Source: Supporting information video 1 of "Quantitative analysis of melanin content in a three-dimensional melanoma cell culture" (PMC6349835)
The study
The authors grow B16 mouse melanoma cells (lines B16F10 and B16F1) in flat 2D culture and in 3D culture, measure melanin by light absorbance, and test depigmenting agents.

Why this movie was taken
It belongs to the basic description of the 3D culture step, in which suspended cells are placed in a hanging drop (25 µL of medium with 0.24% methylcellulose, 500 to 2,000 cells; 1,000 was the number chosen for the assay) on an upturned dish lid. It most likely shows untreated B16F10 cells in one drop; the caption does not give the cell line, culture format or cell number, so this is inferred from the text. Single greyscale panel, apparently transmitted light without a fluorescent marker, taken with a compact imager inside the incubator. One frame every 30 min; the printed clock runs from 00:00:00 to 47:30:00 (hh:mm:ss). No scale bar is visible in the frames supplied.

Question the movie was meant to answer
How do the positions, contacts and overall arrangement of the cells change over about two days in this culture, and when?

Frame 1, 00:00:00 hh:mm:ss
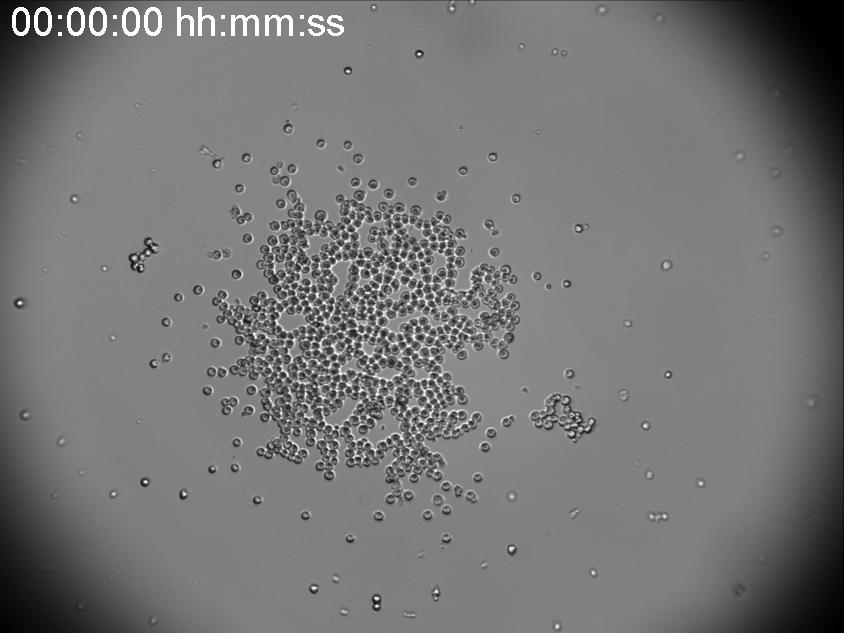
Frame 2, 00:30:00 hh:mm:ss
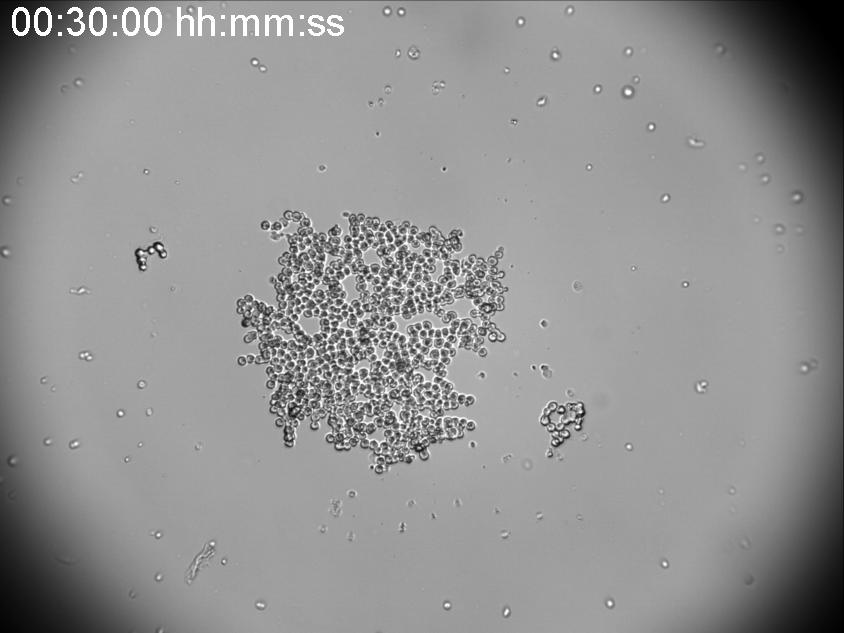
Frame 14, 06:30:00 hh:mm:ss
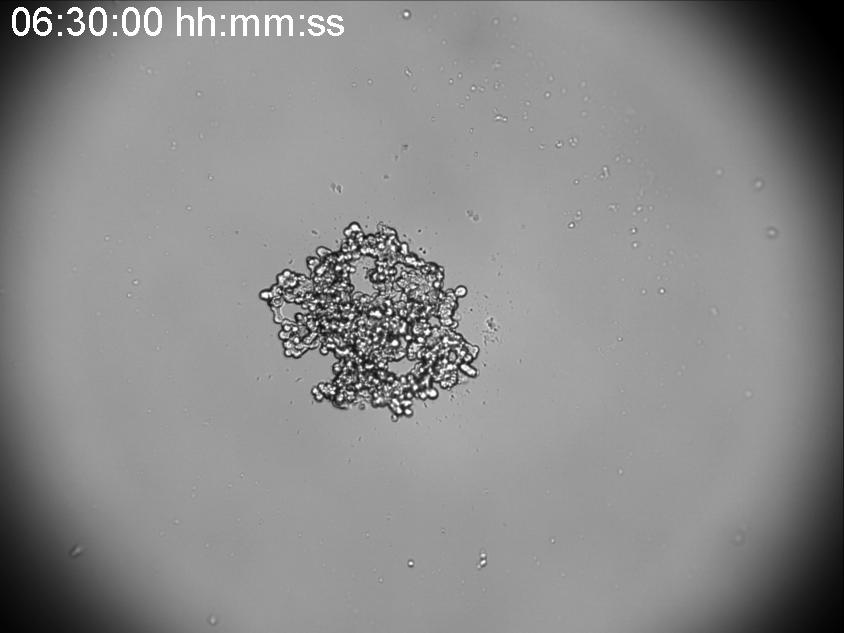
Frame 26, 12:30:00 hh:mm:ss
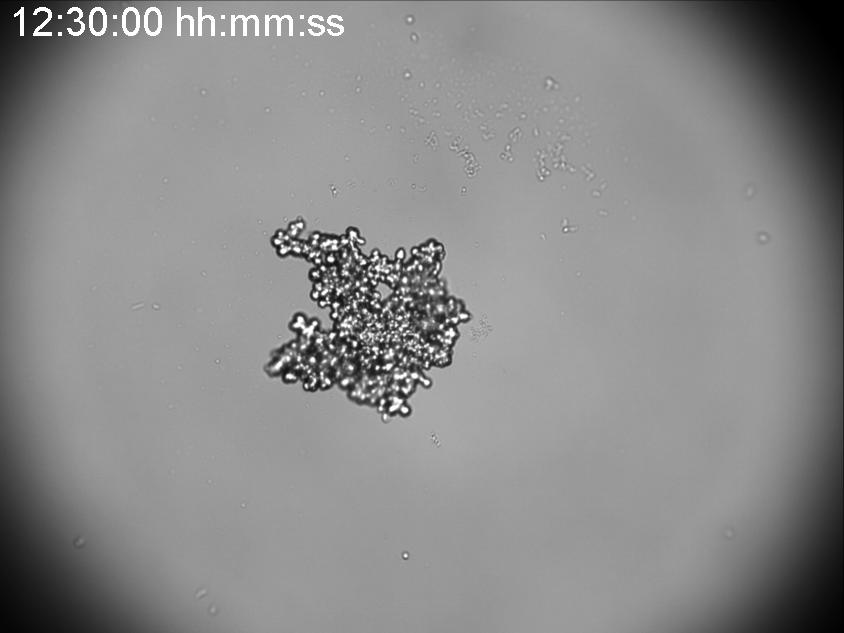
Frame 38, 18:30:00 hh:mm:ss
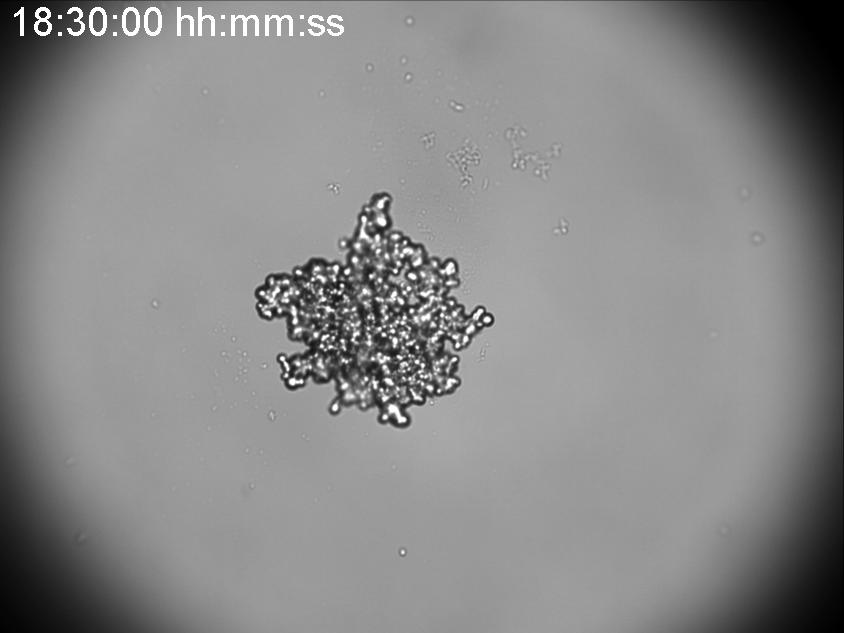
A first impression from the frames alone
Transient epithelium-like sheet that reverts to rounded cells and tears into cords. Frames: around 02:30 to 04:00 the central cells look tightly packed, low in contrast and polygonal inside a thick refractile rim. By 05:00 to 06:30 refractile round cells occupy most of the area and new holes appear between cords, leaving only a shrinking smooth patch. Inference: cells may briefly form broad contacts, then lose them as cortical tension rises and the sheet dewets from within. A changing height relative to the focal plane could make the same contrast change, but would not by itself open holes.

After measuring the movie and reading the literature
Melanoma sheet-to-rounding switch is probably focus and height
In one hanging drop, settled melanoma cells seem to turn from a smooth sheet into shiny round balls, but changing focus and height probably explain that look, while the raft itself really shrinks and its gaps keep changing.

What is missing comes first. There is one hanging drop, no z-stack and no membrane marker, so cell contacts, height and tension are untested.

Cells that settle in a hanging drop form a raft of touching cells that draws together into a clump. The first reader saw a smooth sheet around 02:00-04:00 that broke back into shiny round cells with holes by 05:00-06:30. The appearance is there: central texture falls to frame 6 and rises by frame 11, and bright-cored cells come to cover most of the raft. But touching round cells, bright seams and gaps are present from frame 1, so a sheet that forms and reverts is not shown.

The better explanation is focus plus height. Outside the raft, objects go from 65 dark and 10 bright at frame 4 to 4 and 19 at frame 14, although their identity changes. I therefore followed individual objects. Only five could be followed; five of five trend brighter, but only one reverses sign and two keep their dark contrast. This supports drift weakly. A stronger control lies in the movie: at frames 49-50, one refocus event turns bright balls into dark cells with bright seams while the aggregate keeps its general form. The smooth-centre, refractile-rim sequence then recurs in a thick aggregate. One central measure did not reverse at that event, so the control is clean at the rim and by eye, not in every number.

Drift alone is insufficient. At frames 7-8 rim cells are already bright while most free particles are still dark. I infer lifting or piling up of the rim, in keeping with an outline that shrinks from 54,931 to 32,343 pixels between frames 2 and 13.

Holes are genuine, as the reader argued; focus cannot make them. By eye they shrink by frame 6, are clear at frame 8, mostly closed or covered at frame 9, and present again at frames 10-16. Video 2, a different culture format, has gaps that change without a smooth-sheet stage. Ordinary rearrangement is enough, but a part for tension is not excluded. My hole and spacing measurements failed inspection.

The paper reports settling, aggregation in about 12 h and sheet-like growth; Fig. 3A shows both appearances without comment. Fig. S3 images could not be opened. Contraction of flat aggregates is known, nearest in PMC6361217. I hold focus plus height as the main cause at 80%, and nothing new is established.

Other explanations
1. Transient broad contacts then loss by cortical tension. For: polygonal-looking seams fr 5-9; rim change precedes the particle change. Against: bright seams around dark cores also occur in round cells at fr 1-5 and fr 50-58; appearance is reversed by refocus. Contact length untested. About 10%.
2. Dewetting from within. For: gaps at fr 8 and 10-16 look larger than at fr 6. Against: gaps from frame 1; one clear at fr 8 is mostly gone at fr 9; outline shrinks; gaps without a prior smooth sheet in video 2. Tension untested. About 20% as contributor to some gaps; not exclusive of the others.
3. Pure global focus drift without height change. Against: rim and free particles differ within the same frames. About 10%.
4. Display scaling or splice. Background steps at fr 1->2 (128->159) and 49->50 (155->141), but only a slow 159->152 change within fr 4-14. Under 3% for this window.

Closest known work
Nearest: PMC6361217 (opened): HC11, 4T1, T47D suspended cells, 30 min time-lapse, projected area shrinks through aggregation and compaction, then growth; discoidal at 24 h in HC11 and 4T1. Same: contracting flat aggregate. Differs: mammary cells, no reversion from a sheet in the passages read, and its analysis fills holes.
PMC6349835 (source, opened): same movie; gravity settling and aggregate in about 12 h.
PMC7370299 (opened): ovarian cells aggregate then contract within about 8 h and up to 24 h; ends in compact spheroids.
PMC3599259 (opened): lifted keratinocyte sheets contract, reduced by blebbistatin; starts from a confluent cultured sheet.
PMC6065389 (opened): bright-field intensity of cell contour and interior varies with z; supports the optical explanation in principle only.
PMC5943362 (opened): focal drift in bright-field time-lapse, 40 um compensated in 24 h; different device.
PMC5620055: search result only, not opened.
Left as new: nothing established; only the description of gaps coming and going in one B16 drop.

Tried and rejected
Bright- versus dark-core peak counts stayed near 0.5 in every frame, even across the fr 49->50 refocus: failed control, not used. Strong-pixel fractions rise for bright and dark alike, so they show contrast only. Central patch-skew fails to reverse at the refocus and is near 1 in video 2's early frames, so it is not a reliable polarity reading. Automatic hole counts include bays and miss visible gaps. Cell spacing: implausible 8.5 px peak in this movie; nearest-neighbour values biased, so no test of contact or packing succeeded. Same-object tracking in video 2 as a no-drift control failed: of 126 tracks most of those printed are fixed background pattern with near-zero slope, and the output was cut off before the totals. Video 2's own edge band also declines, 1.22->1.04 at fr 1-18, so it is not perfectly constant in focus or height. Debris skew at fr 71 and 95 is affected by masking. Searches for tissue dewetting gave no closer match.

